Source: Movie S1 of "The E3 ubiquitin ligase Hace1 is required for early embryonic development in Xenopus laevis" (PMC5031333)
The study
The authors use morpholinos, which block translation of a chosen mRNA, and mRNA injection in frog embryos to test what Hace1, and its known target Rac1, do in early development. Neural tube closure is one of the processes they film.

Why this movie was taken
It is the uninjected control, for comparison with embryos injected on one side. A whole living embryo was placed dorsal side up at stage 13 in a groove in 2% agarose and imaged with a stereomicroscope. There is no fluorescent marker; natural pigmentation helps show the inner edges of the neural folds. Single panel, dorsal view, anterior to the top (as in the matching figure); the white dotted line marks the midline. Images were taken every 5 min; no clock or scale bar is visible in the frames supplied. The groove presses the embryo from the sides, which can sometimes cause a transient posterior protrusion.

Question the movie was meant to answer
How does the dorsal surface of an untreated embryo change during neurulation, and how do its left and right sides compare?

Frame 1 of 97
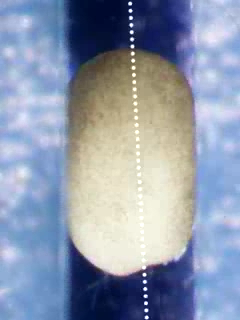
This is a whole, uninjected Xenopus embryo at about stage 13, when gastrulation is finishing and the dorsal ectoderm has become neural plate. The plate has a pigmented superficial epithelium over deep neural cells, with notochord and somitic mesoderm beneath. In Xenopus generally, deep neural and mesodermal cells crawl between one another toward the midline, narrowing and lengthening the back (convergent extension). Superficial cells constrict their apices through actomyosin, bending the plate, while the flanking epidermis moves medially as the folds rise and fuse. Rac1 drives the actin protrusions and adhesion changes these movements need, and Hace1 marks active Rac1 for degradation. This control sets the normal pace and left-right symmetry against which one-sided injections will be judged.

At the start, the plate has not visibly begun to bend: the dorsal surface is smooth, with no raised folds, groove or pigmented fold edges on either side of the marked midline. Pigment is finely scattered, denser anteriorly and sparser posteriorly, with no sharp lines that would suggest concentrated apical constriction. The oblong shape cannot be read as axial elongation, because the groove compresses the flanks. The uneven posterior end, bulging further on the embryo's left, is probably also partly due to that pressure, near where the closing blastopore should lie.

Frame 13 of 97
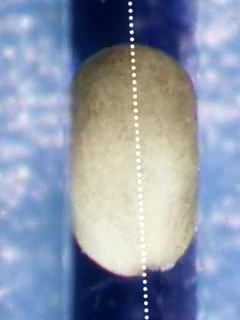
The embryo is already narrowing and stretching its posterior back, although its neural plate has not begun to bend: neither side has raised a fold or gathered pigment into a line, and no groove marks the midline. Surface texture over the posterior trunk drifts toward the midline from both sides. A strip of tissue spanning about two-thirds of body width at the start spans about 55% an hour later, and lengthens by roughly a fifth. The head region hardly narrows. This fits convergent extension. In Xenopus generally, cells intercalate in the deep neural and mesodermal layers and also in the superficial plate epithelium [PMC6115189], but no cell can be resolved here.

The middle of the back also moves forward by about 5% of body length, while the whole body lengthens by no more than about 2%. A slight forward pitch could add to this movement, and foreshortening at the tail exaggerates the stretch, but neither would bring left and right tissue together.

Posteriorly, the bulge on the embryo's left shifts toward the midline and the recessed right side fills out, leaving a shallow, ragged notch just right of the midline. Tissue convergence and blastopore closure could contribute, as could relaxation after compression or a slight roll.

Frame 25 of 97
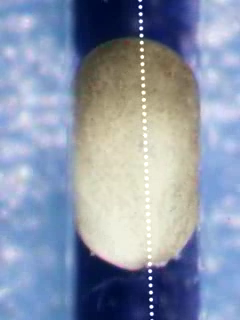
The embryo keeps converging and extending its posterior back beneath a still smooth outline: no fold, pigmented fold edge or midline groove appears on either side two hours into the recording. The tissue strip over the posterior trunk narrows from about 55% to 45% of body width and stretches by about a quarter along the axis, whereas the head region narrows by only about 3%. Other Xenopus work found the same regional split: planar-polarised intercalation narrows and lengthens the posterior plate and pushes the anterior plate passively forward [PMC9340557]. That is probably what carries surface tissue over the middle of the back forward by nearly 10% of body length, about twice as far as in the first hour.

The pale posterior ectoderm advances with this stream. The rougher, pigmented tissue on the posterior right moves medially with it, so much of it is probably lateral plate rather than newly exposed flank. Part of the forward flow is not extension, because both ends of the body also shift forward by about 2-3%, through sliding or pitching, and body length changes by no more than about 1%.

Behind, the notch becomes shallower and the right contour rounder. The left still protrudes further, probably from posture and compression more than from different neural morphogenesis.

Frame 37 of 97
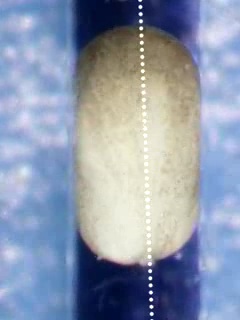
The embryo's back is now converging and extending strongly, still without raised neural folds after three hours. Over the posterior trunk the tracked strip narrows from about 45% to 31% of body width, the fastest rate so far. The anterior plate begins to narrow only modestly. Surface tissue over the middle of the back streams forward by about 18% of body length, nearly twice the previous hour's movement. The head end itself advances only about 5%, and the body lengthens by about 3%. The back's surface therefore moves relative to the outline and carries the anterior plate over the curve of the head, as expected if the extending trunk plate pushes it. Some forward pitching of the whole embryo is likely too, but cannot explain tissue approaching the midline from both sides.

Pale ectoderm just right of the midline is drawn out into a narrowing forward strip. The darker tissue on its right moves with it and is probably lateral neural plate. A faint oblique border emerges on the left in about the last quarter hour, probably the plate's edge, before either side has a distinct fold.

Posteriorly, the left bulge flattens in a short step midway, the notch is nearly gone and the sides match better.

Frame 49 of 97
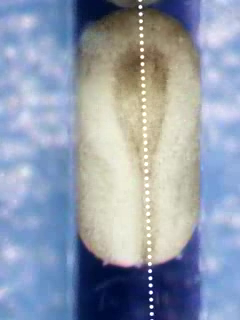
The embryo has entered rapid neural tube closure: both neural folds rise and sweep toward the midline, leaving a keyhole-shaped plate that is broad at the future brain and narrow at the trunk. The trunk part was narrowing long before the folds rose, so it arrives at the midline first; the brain plate does most of its narrowing only now. Faint plate borders appear first, then the open anterior plate narrows from about two-thirds to under half of body width in the last half hour. Pigment concentrates there, most strongly in the last 20 minutes, as expected if superficial cells constrict their apices, though shading in the deepening hollow adds to it. The order fits other Xenopus work, in which convergent extension of the posterior plate comes first and apical constriction across the whole plate follows [PMC9340557]. Trunk folds now nearly meet along a thin seam; fusion cannot be judged.

The body lengthens by about 7-8% while its tail end stays put, consistent with axial extension channelled by the groove. By the end, its advancing head reaches an embryo lying in front. Both folds advance at similar rates; the left edge lies farther from the marked midline by only about 2-3% of body width, little more than the marker's own uncertainty.

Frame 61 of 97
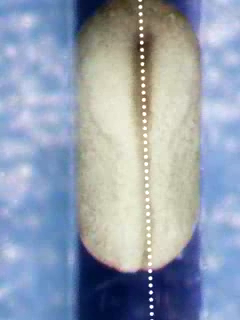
The embryo is closing its future brain region, turning the keyhole-shaped plate into a narrow slit. Over the hour the open anterior plate shrinks from about 44% to 16% of body width, fastest in the first half and then slowing. Its edges become nearly parallel, so the broad head plate narrows along its whole length rather than only zipping forward from the trunk.

The exposed floor darkens steadily, consistent with apical constriction packing pigment into smaller surfaces, though shadow in the deep groove now adds much of it. The epidermis follows the folds medially, but whether it pushes them is disputed: one Xenopus study concludes that the folding plate pulls it along passively, against an earlier proposal of active deep epidermal migration [PMC9340557]. The trunk seam persists, so fusion is still unproven.

The left fold travels slightly further, leaving the anterior edges almost equidistant from the midline. The difference made up is only a few percent of body width, so a slight roll or the marker's placement could account for it. Curved creases now flank both cranial folds, probably outlining brain or neural crest bulges. The body gains at least 5% in length, and its tail end now also moves back slightly, once the head has met the embryo in front.

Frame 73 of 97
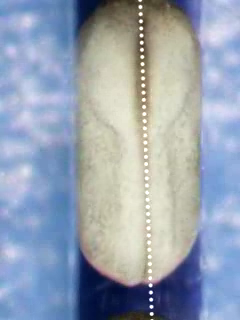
The embryo moves from fast fold closure to slow sealing of the brain slit while its back takes on relief. The open cranial gap narrows only from about 16% to 12% of body width, its floor still dark in a deep groove. With the folds almost touching, what remains is probably the last fold apposition and epidermal joining. The midline marker covers much of the trunk seam, so fusion remains unproven.

The creases behind both cranial bulges deepen, curve toward the midline and continue back along the trunk, setting off a paler axial ridge about 40% of body width. This ridge probably contains the forming neural tube and the somitic mesoderm beside it, with flank ectoderm outside. Both sides form it; the right furrow is sharper, perhaps from roll or lighting.

The tail end moves back steadily by about 5% of body length and tapers, consistent with continuing convergent extension and early tail shaping, though groove pressure may contribute. With the head at the frame edge, total elongation may be larger.

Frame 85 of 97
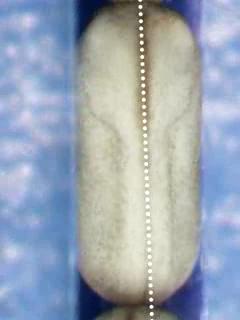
The embryo keeps lengthening its trunk while its brain slit seals slowly. The cranial creases hold their place as the tail end moves back by about 6% of body length, so most of the gain lies in the trunk. The pale axial ridge also narrows, from about 42% to 37% of body width. Narrowing with lengthening fits continuing convergent extension of the neural tube and the notochord and somitic mesoderm beneath. The tail advances mainly in the first half hour, then nearly stops as it meets the neighbouring embryo, so the slowdown may be mechanical.

The slit narrows only slightly, but its floor grows paler, probably because the groove is becoming shallower as the folds come together. Complete fusion is still unproven. The cranial creases now form nearly mirror-image curves on both sides.

The posterior point and notch round off, so the earlier taper was probably a transient protrusion from groove pressure more than tail shaping, although contact may also blunt it now.

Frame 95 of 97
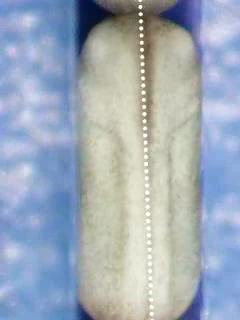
The embryo is mostly being pushed backward along the groove while its head takes on paired relief. The head end and both cranial creases move back together by about 4% of body length as an embryo in front enters the frame against the head, so that neighbour is probably pushing. The body gains only about 2-3% in length before its tail leaves the frame, so most of the tail's movement this time is displacement, not convergent extension.

Pale swellings now stand out at both front corners of the head, with shallow hollows behind them. Given their place and timing, they are probably eye primordia, the optic vesicles pushing the ectoderm outward. The creases behind run more transversely, probably as the cranial bulges reshape. The axial ridge narrows slightly at most, but its edges now run nearly parallel toward the tail.

The pigmented brain slit barely changes, so it may be a shallow gap or a closed seam keeping its pigment. It sits slightly right of the fixed midline, probably from a small roll or shift, since left and right otherwise match.

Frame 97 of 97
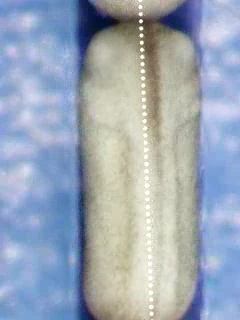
The embryo is rolling toward its right side, with little new morphogenesis in these ten minutes. The axial ridge, brain slit and furrows shift right together by about 5-7% of body width, exposing more left flank and hiding part of the right, while the ridge keeps its width. The narrower outline therefore cannot be credited to convergent extension. The neighbour also presses the head end back, but the creases barely follow, so the head is slightly shortened or tilted. This supports the earlier suspicion that the slit's offset comes from a roll.

The roll uncovers the trunk midline beside the marker: a faint, shallow line on continuous ectoderm, with no open gap. The trunk folds have thus at least met and probably fused. The brain slit keeps its pigment, so complete cranial fusion remains unproven.

Overall, this control forms, raises and closes its folds nearly symmetrically, fastest in mid-recording; its late left-right difference mostly reflects posture.

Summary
The neural plate becomes a tube by combining cell intercalation, which narrows and lengthens the back, with apical constriction of superficial cells; the epidermis follows medially. In other Xenopus work, intercalation occurs in deep cells and in the superficial epithelium [PMC6115189], acts first and only posteriorly, and is followed by apical constriction across the plate [PMC9340557]. The movie shows only the surface results. For about 3 h no fold rises, yet the back is not still: a strip over the posterior trunk narrows from about two-thirds to one-third of body width as mid-back tissue streams forward ever faster, while the brain plate narrows little. By 4 h both folds have risen, nearly meeting over the trunk while the brain plate remains open. That opening shrinks from roughly two-thirds of body width at 3.5 h to 44% at 4 h, 16% at 5 h and 12% at 6 h, then seals slowly. Its floor darkens up to 5 h, consistent with apical constriction plus groove shadow. From 5 to 7 h, creases outline the cranial bulges and a narrowing axial ridge. By 7 h the body is about one-third longer at nearly constant width, consistent with convergent extension channelled by the groove. Probable eye primordia bulge by about 8 h, when a neighbouring embryo pushes the body and it rolls.

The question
The untreated dorsal surface changes from a flat, converging plate to paired folds, a narrow slit and a nearly closed midline with a raised axial ridge. Its left and right sides do this almost in parallel: posterior tissue moves medially on both sides before folding, the left fold edge lies only about 2-3% of body width farther out at 4 h (frame 49), the anterior edges lie almost equally far from the midline at 5 h (frame 61), and the cranial creases nearly mirror each other at 7 h (frame 85). The posterior asymmetry in frames 1–25 and the offset slit in frames 95–97 mostly reflect posture, compression and roll. The movie answers clearly for surface form and pace, but only partly for final closure, because cranial fusion is unproven. One control cannot show normal variation or test Hace1 or Rac1.

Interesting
1. The embryo lengthens by about a third without comparable narrowing of its outline. Its depth may therefore decrease, or its volume may increase. The lengthening is clear, but its cause is uncertain because pitch and the groove affect the outline. Simultaneous side views, with and without a groove, would test this.

2. The cranial midline keeps a dark pigment stripe at 8 h, while the trunk seam is pale and continuous. Brain closure may finish later, or strongly constricted cells may leave pigment at a closed seam. The regional difference is clear; its meaning is not. Live membrane and F-actin imaging, plus cross-sections at both levels, would separate these possibilities.

3. Folding looks abrupt, but the posterior trunk surface narrows from the first hour, whereas the brain plate narrows mainly after 3 h, as pigment gathers. Trunk and brain may thus reach the midline by different means: early convergent extension, then apical constriction. I am confident about the regional timing, less about the mechanism, because no cells are resolved and pitching adds to the forward flow. Tracking labelled cells while blocking Vangl2 or Shroom3 separately would test it.

